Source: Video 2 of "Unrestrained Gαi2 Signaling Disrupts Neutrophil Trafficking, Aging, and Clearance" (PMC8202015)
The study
The authors compare neutrophils from wild-type (WT) mice with neutrophils from mice carrying the G184S knock-in mutation in the G-protein subunit Gαi2. The mutation blocks the binding of RGS proteins, which normally shorten Gαi2 signalling. They examine where the neutrophils reside and how they respond to chemoattractants.

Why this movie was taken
It shows skull bone marrow of living, anaesthetised mice by two-photon intravital microscopy after CXCL1, a ligand of the receptor CXCR2 (Methods: 40 µg/kg, intravenous). Left panel: WT; right panel: G184S, both LysM-GFP bone marrow-reconstituted mice. Green: LysM-GFP neutrophils. Red: blood vessels outlined by injected Evans Blue. Blue: probably second harmonic signal from collagen/tissue, as in a related figure. Each panel has its own clock: left 0 to about 60 min, right 0 to about 44 min, so the panels should not be assumed to run at the same speed. The delay between injection and first frame is not given here. Scale bars 50 µm. A companion movie shows PBS-treated mice.

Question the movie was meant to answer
How do WT and G184S neutrophils behave in the marrow and its vessels after CXCL1?

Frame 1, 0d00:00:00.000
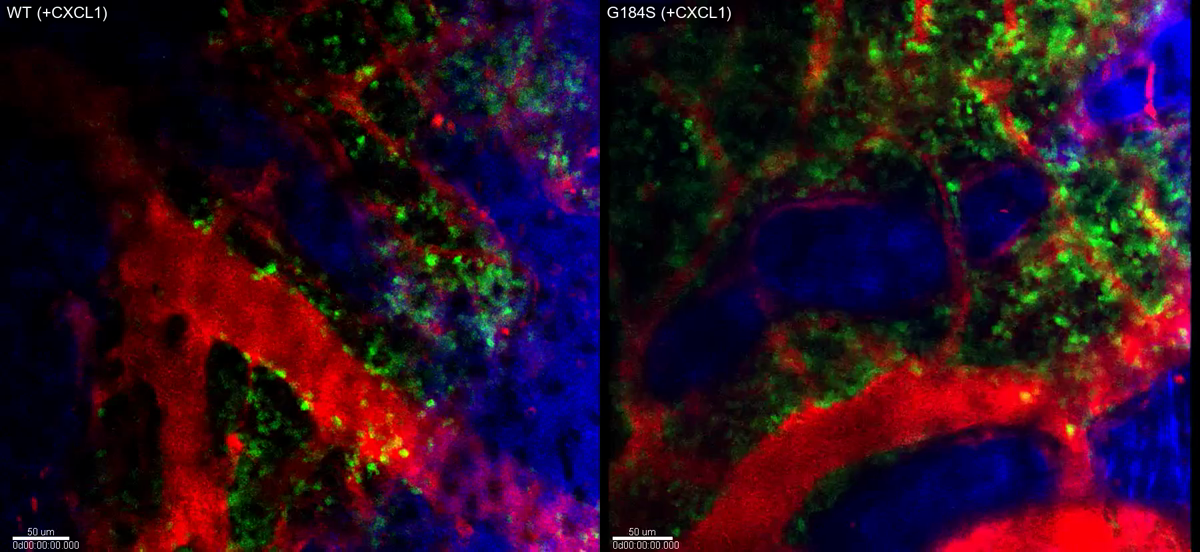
The skull marrow is a neutrophil factory and reserve, where LysM-GFP marks myeloid cells, the brightest probably mature neutrophils, packed between thin-walled sinusoids filled with Evans Blue and bounded by collagen-rich bone. In other work, stromal CXCL12 acting on CXCR4 holds neutrophils here, while CXCL1 and CXCL2 acting on CXCR2 draw them through sinusoidal endothelium into blood [PMC6767022, PMC12727938]. Both receptors signal through Gαi2, and RGS proteins normally end each pulse by speeding GTP hydrolysis. In G184S cells that brake cannot bind, so prolonged signalling could strengthen retention, boost mobilisation, or blur the directional sensing a cell needs to leave. Intravenous CXCL1 tests which prevails.

At clock zero most neutrophils in both marrows are still in the parenchyma, but WT cells are already gathered at one part of a vessel. About a dozen overlap the far end of the large branching sinusoid, and several bright ones line its walls, where they could be poised to exit or newly arrested. G184S cells fill the spaces around the bone islands more densely, though one field per genotype may simply reflect local anatomy. Only a few GFP cells overlap the G184S large vessel, including two in the close-up. Any of these may be inside, adherent, or just above or below the lumen. CXCL1 may already be acting, so this is not necessarily a resting baseline, and a still cannot show motility.

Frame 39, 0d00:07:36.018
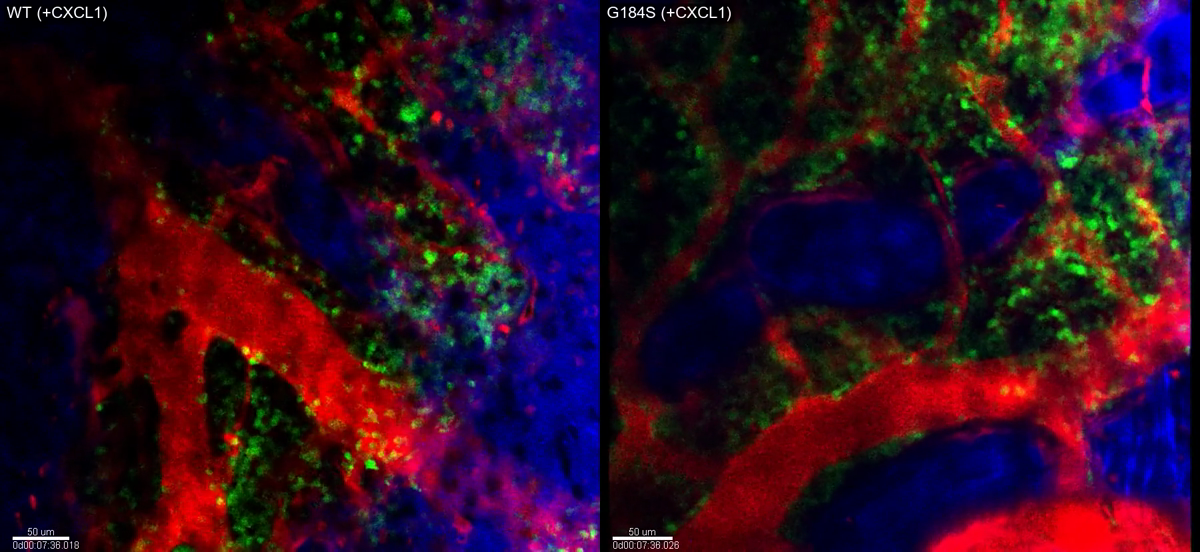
Neutrophils are rearranging locally in both marrows, but neither shows clear net emptying in these first 7.6 minutes. In WT, the bright row along one wall of the large sinusoid thins, while GFP cells appear at the fork between its branches and persist there. Cells also stay over the vessel's far end, although their arrangement changes. Freely flowing cells would be swept away within seconds, so these are probably wall-adherent, crossing the endothelium, or just outside it. CXCR2-driven movement toward sinusoids would fit, but no complete crossing can be followed.

G184S neutrophils reshuffle within the crowded pocket beside the bone islands, which remains well populated, and GFP cells persist along the narrow neighbouring vessel. Persistent Gαi2 signalling could favour retention or adhesion, but this is a guess. The G184S focal plane seems to shift, since vessel segments sharpen across the field, so the weaker GFP near the upper vessels cannot be read as cell loss.

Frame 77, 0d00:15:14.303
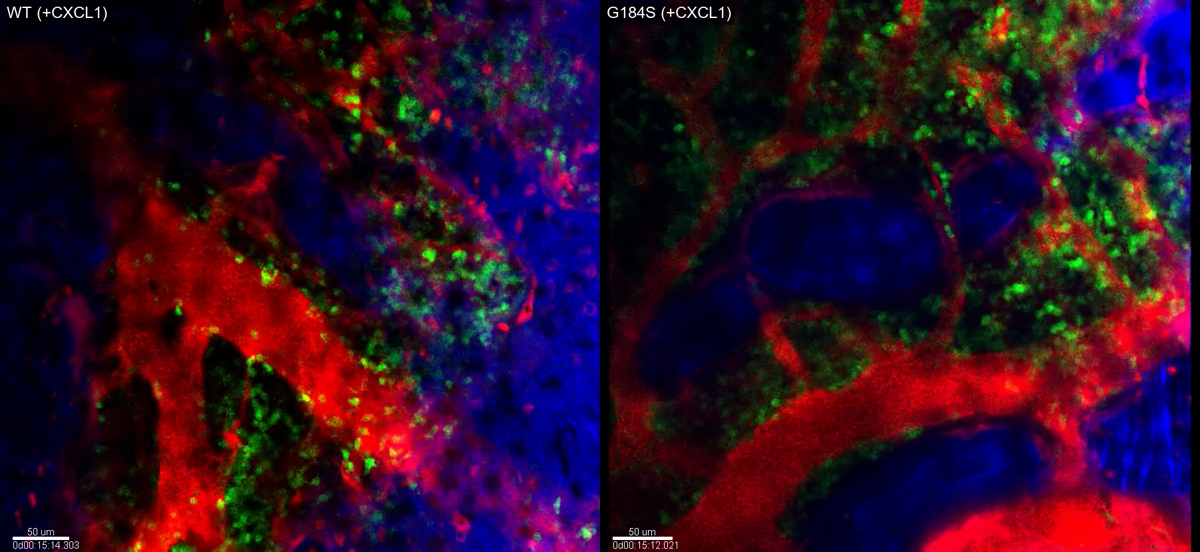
WT neutrophils are engaging the large sinusoid more, while most G184S cells stay in the marrow. Near 9 minutes rounded GFP cells are strung out along the trunk wall beyond the fork, and within two minutes they have regrouped into a tight pair. The lower branch gains cells at about 10 to 12 minutes and then loses many of them. By 15 minutes several sit over the trunk, where few were seen earlier, and others overlap the smaller vessels nearby. GFP cover over the whole vessel rises by about a quarter from its starting level. Changing positions over minutes suggest crawling or transient arrest on endothelium, probably through CXCR2-triggered integrin adhesion, although cells just outside the wall would look similar. The WT parenchyma is still well stocked, so any exit is gradual or offset by cells moving in.

G184S cells shift and change shape within the crowded pocket without clearly draining from it. The bright overlap on their large vessel fades, but the narrower vessel beside the pocket keeps its GFP cells. The mutants therefore are motile and can reach vessels; prolonged Gαi2 signalling may impair directed exit, but continued focal drift makes this tentative.

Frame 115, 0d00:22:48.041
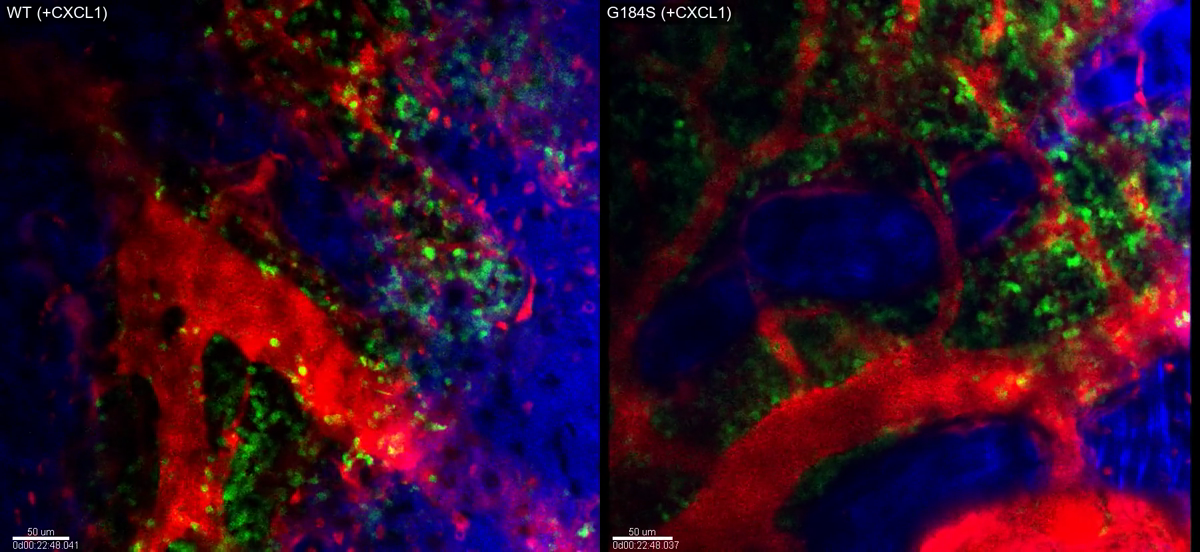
WT neutrophils keep exchanging along the large sinusoid rather than steadily accumulating there. A GFP cell, apparently the same one, stays at the edge of the small tissue pillar inside the vessel for about five minutes and shifts around it, a pace that fits crawling on endothelium. A bright cluster on the opposite wall holds its place, while cells near the wall below the fork change every minute or so. One appears as a rod at about 21.6 minutes, and by 22.8 minutes rounded cells lie over the lumen there; the rod could be a polarised crawling cell or one smeared by motion during scanning. The vessel's far end changes its cells but stays populated, and GFP cover over the whole vessel holds level, so arrivals and departures roughly balance. A thin GFP streak within the far end at 22.8 minutes is probably a cell in faster motion, which would place some neutrophils in flowing blood.

G184S cells still fill the pocket beside the bone islands, and most of their large vessel lacks distinct GFP cells, apart from some overlap near its junction with neighbouring vessels. The two clocks agree closely, so this contrast is at matched elapsed times, consistent with prolonged Gαi2 signalling favouring retention, though dense packing could hide exchange.

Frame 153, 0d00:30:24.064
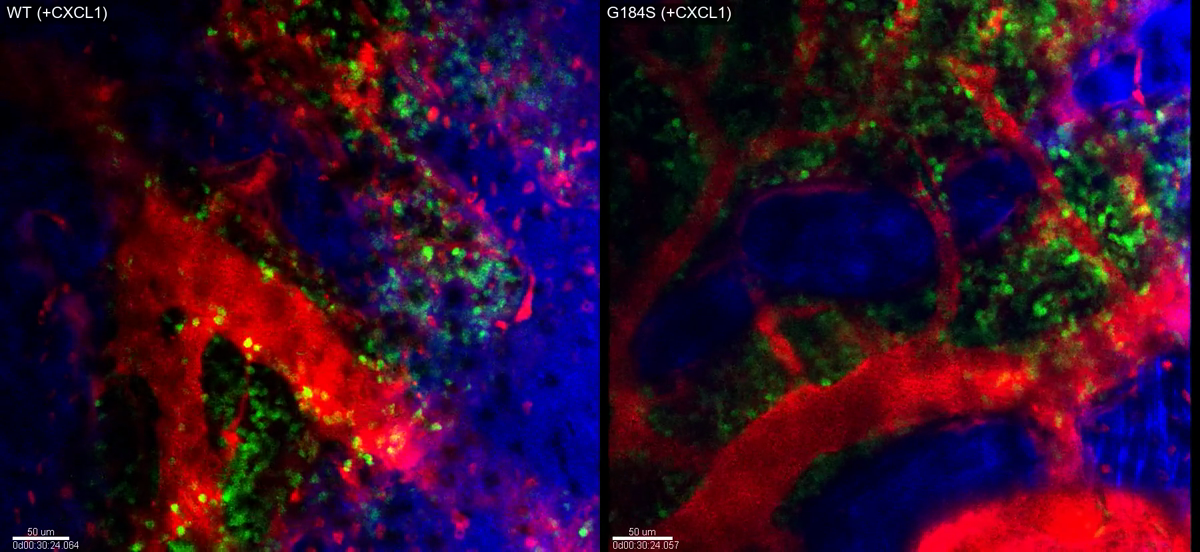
WT neutrophils refill the fork of the large sinusoid after a local lull, whereas G184S cells make a briefer contact that fades. The lull is confined to the fork, where few GFP cells lie from about 17 to 25 minutes. The trunk wall beyond it stays occupied, and GFP cover over the whole vessel holds level. From about 27 minutes bright cells come and go at the fork, and by 30 minutes it and the lower branch hold several. Thin streaks along the trunk at 28 minutes are probably cells carried faster than one scan can follow. Slow and fast cells together suggest that neutrophils arrest and release along the wall. They could be newly leaving the marrow or blood neutrophils captured by CXCL1-activated adhesion; no crossing shows which.

G184S cells cluster over the large vessel near its junction from about 22 to 27.6 minutes, then mostly disappear from that plane within a minute, with a few fainter ones there at 30 minutes. That persistence rules out free flow, so the mutants probably can adhere too, unless the cluster lay just outside the lumen. Others still shift along the narrow vessel, while the crowded pocket stays full. Prolonged Gαi2 signalling therefore does not abolish vessel contact here; impaired exit remains possible, but retention could equally reflect replenishment.

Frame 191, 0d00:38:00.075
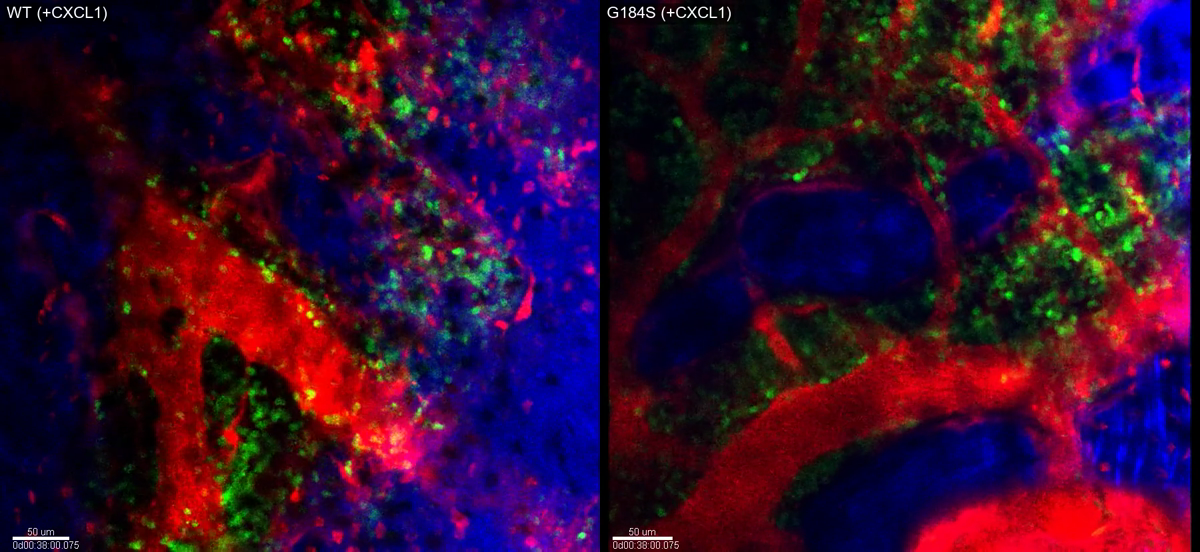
WT neutrophils turn over along the large sinusoid again while their overall hold starts to grow. The bright cells at the fork are mostly gone by 33 minutes, reappear there as a bright group at 37.4 and have cleared by 38. Cells further along the same trunk wall last longer and change places. The lower branch has bright groups at 31.6 and 34.2 minutes but fewer cells by 38, when several line the opposite trunk wall. Contacts lasting minutes fit reversible adhesion and crawling; release into blood, movement along the wall or loss from the focal plane could each end them.

G184S neutrophils also use their large vessel, though few at a time. One cell travels about 40 µm along the marrow-side margin of this vessel between 35.4 and 36.8 minutes, at roughly 28 µm per minute. That steady pace is far too slow for free flow and fits fast crawling or slow rolling. Another stays over the lumen near the junction from about 35 to 38 minutes and changes shape, while a thin streak there at 32.4 minutes is probably a fast-moving cell. Others rearrange within the crowded pockets, and a few gather in the strip above the large bone island. Prolonged Gαi2 signalling therefore spares motility and at least some wall contact; fewer or less lasting contacts would fit weakened engagement. Neither parenchyma has visibly emptied, so retention itself does not yet separate the genotypes.

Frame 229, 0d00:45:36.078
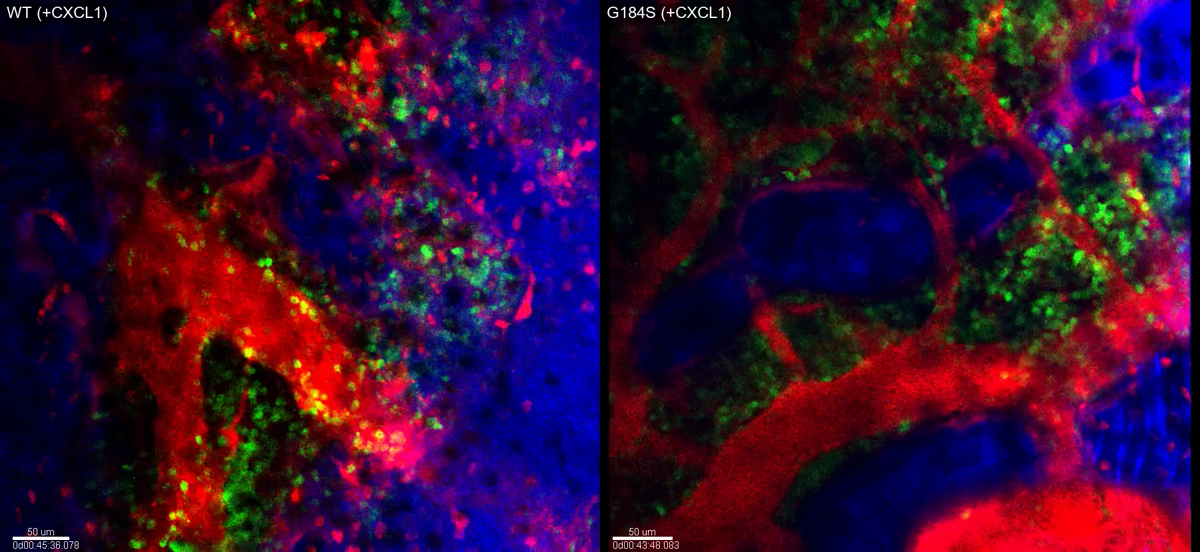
WT neutrophils are now holding on to the large sinusoid in greater numbers. GFP cells line the trunk wall beyond the fork from about 39 to 40 minutes, and that stretch stays occupied through 45.6, with more cells on the opposite wall, at the fork and in the lower branch. Earlier contacts came and went, so this looks more like net build-up, probably because CXCR2-driven integrin adhesion or arrival now outpaces detachment. The cells could be leaving the marrow or captured from blood; no crossing shows which, and the WT parenchyma remains populated. A bright string along a small upper vessel at 40.6 minutes is gone by 41.8, so engagement there is brief.

G184S neutrophils keep rearranging in their pockets and overlapping the narrow vessels, while the large vessel stays mostly clear. Their recording stops at 43.8 minutes, so the final stillness is not arrest. Up to then, prolonged Gαi2 signalling fits weaker engagement with the large vessel, though vessel type and flow may differ between these single fields.

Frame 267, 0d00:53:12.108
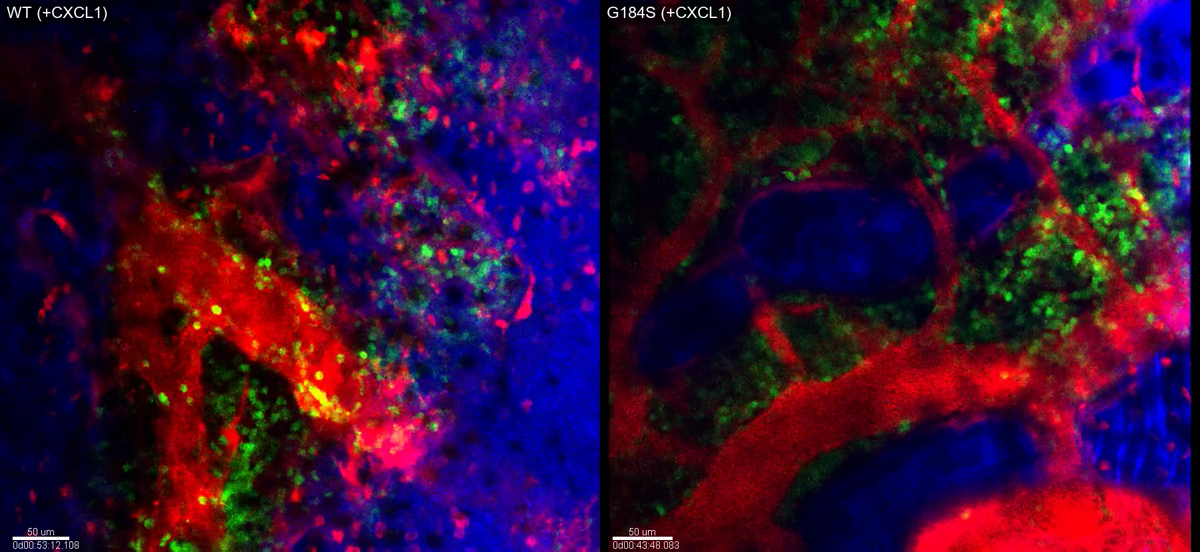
WT neutrophils are sustaining their hold on the large sinusoid and spreading further up its trunk. The trunk wall beyond the fork stays occupied throughout but gains no more, while its cells regroup from a compact patch to separate rounded cells at about 49.4 minutes and a dense cluster again by 53. Upstream or downstream of it, the broad trunk above the fork gains GFP cover by roughly half, so that one favoured wall has levelled off while engagement extends elsewhere. A bright pair just outside the opposite wall hardly moves, so this exchange is not simply tissue drift. Slower local flow or locally adhesive endothelium could favour capture at the wall, and continuing arrival could fill the rest.

In the lower branch individual groups are brief, but the branch stays in use: rounded cells gather at 48.2 minutes and largely disperse by 49.4, and others are there at 51 to 53. Thin GFP streaks along the upper trunk at 50.6 minutes are probably fast-moving cells smeared during scanning, again placing some neutrophils inside the lumen. Whether they came from marrow or blood remains unresolved, and the parenchyma is still stocked.

The G184S recording has ended, so this later WT engagement has no mutant counterpart.

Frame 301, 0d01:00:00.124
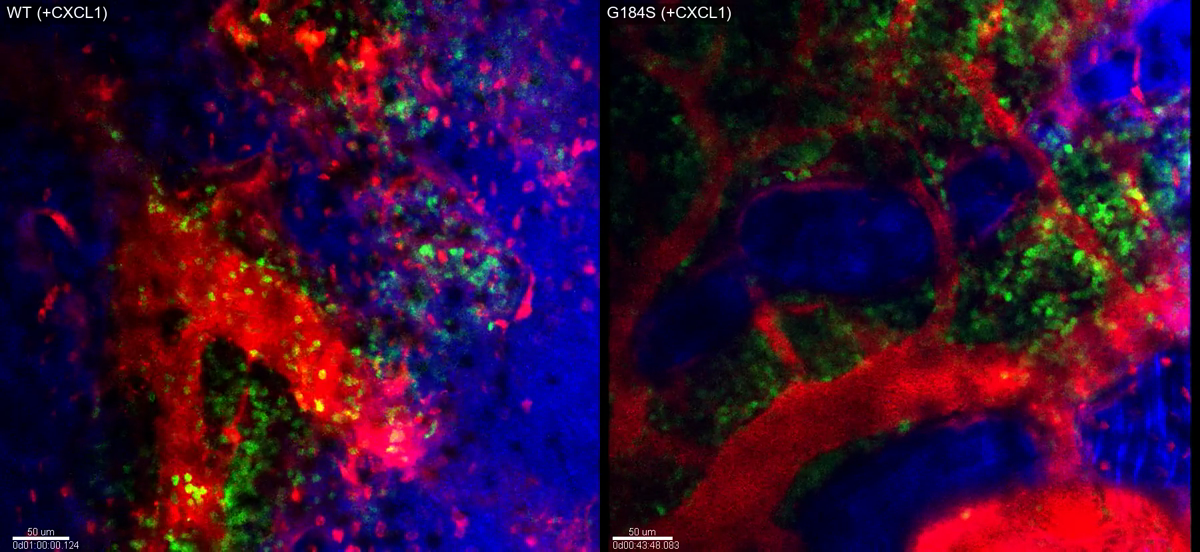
WT neutrophils end the hour spread along much of the large sinusoid while individual cells still come and go. On the trunk wall beyond the fork, the dense cluster of 53 minutes breaks up by 54.4 and small groups re-form. Many rounded cells cover the upper trunk and opposite wall at about 55, and again both walls at 58.8, before thinning somewhat by 60. The lower branch is repeatedly reoccupied and finishes with a tight group of cells. GFP cover over the vessel is now about two and a half times its starting level, while cover outside the vessel has hardly changed. This points to build-up at the vessel rather than a generally brighter image. Rearrangement within about a minute fits reversible integrin adhesion and crawling, probably sustained by CXCR2 signalling. Marrow exit and capture from blood both remain possible, since no crossing is visible and the parenchyma is still stocked.

G184S has no data beyond 43.8 minutes. Up to then its cells moved locally, and one travelled along the large vessel, but GFP cover there showed no rise. In the companion PBS-treated WT field, cover over the large vessel does not rise either, so the WT build-up is consistent with a CXCL1 response that prolonged Gαi2 signalling weakens. One field per genotype, with focal drift, cannot establish it.

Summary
The marrow stores neutrophils beside thin-walled sinusoids. In other work, CXCL12–CXCR4 signalling holds them there and CXCR2 ligands such as CXCL1 draw them into blood [PMC6767022, PMC12727938]. Both receptors use Gαi2, which RGS proteins switch off quickly in WT but not in G184S cells.

At clock zero most neutrophils of both genotypes lay in the parenchyma, with a WT group already over the far end of the large sinusoid. WT engagement rose by about a quarter by 9–15 minutes, held level with constant turnover until about 30, then climbed. The trunk wall beyond the fork filled most by 41–47 minutes, and cells then spread over the upper trunk until 60. Minutes-long contacts fit reversible adhesion and crawling; thin streaks suggest other cells moving fast in the lumen.

G184S cells rearranged in crowded pockets and overlapped narrow vessels. They clustered near the large vessel's junction from about 22 to 27.6 minutes. One travelled about 40 µm along this vessel's margin near 36 minutes while another stayed near the junction, but no build-up followed before recording ended at 43.8. Neither parenchyma visibly emptied.

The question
The movie answers this partly. After CXCL1, GFP cover over the WT large sinusoid rises from about 4% to 9% by 43 minutes and 10–11% by 60. Over the G184S large vessel it falls from about 3% to 1% by 43 minutes, although general dimming and focal drift contribute to that fall. The companion PBS-treated WT field shows no rise (about 2.4% to 1.4%). G184S neutrophils remain motile and can move along the vessel, so prolonged Gαi2 signalling more likely weakens mobilisation or sustained adhesion than movement itself. Later WT frames have no mutant counterpart. No crossing is visible, so marrow exit cannot be separated from capture out of blood. One field per condition, different anatomy and focal drift limit the conclusion; trends within each field are safer than comparing absolute levels.

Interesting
First, small Evans Blue-positive bodies become about three times as numerous within the WT bone, with little change in the marrow. They show no such rise in the G184S or PBS-treated WT fields. Their isolated, oval form inside collagen-rich bone suggests osteocytes in their lacunae, stained by dye-bound albumin, rather than marrow macrophages. The bone signal itself strengthens as the plane drifts, so deeper or shallower bone entering focus could explain the increase. I am fairly sure of the location, less of the identity and cause. A fixed-depth stack with an osteocyte marker would test it.

Second, WT neutrophils return to the same sites: the fork, the trunk wall beyond it and the lower branch, before spreading up the trunk. Local flow or adhesive endothelium could create such hotspots. I am moderately confident of the recurrence. Flow mapping, staining for ICAM-1 and VCAM-1, and integrin blockade would test the cause.

Third, a G184S neutrophil moves along its large vessel at about 28 µm per minute without stopping for long. Prolonged Gαi2 signalling might leave movement along endothelium intact but shorten firm arrest. This rests on one cell, so confidence is low. Three-dimensional tracking in mixed WT/G184S chimeras, sharing the same vessels, would test it.

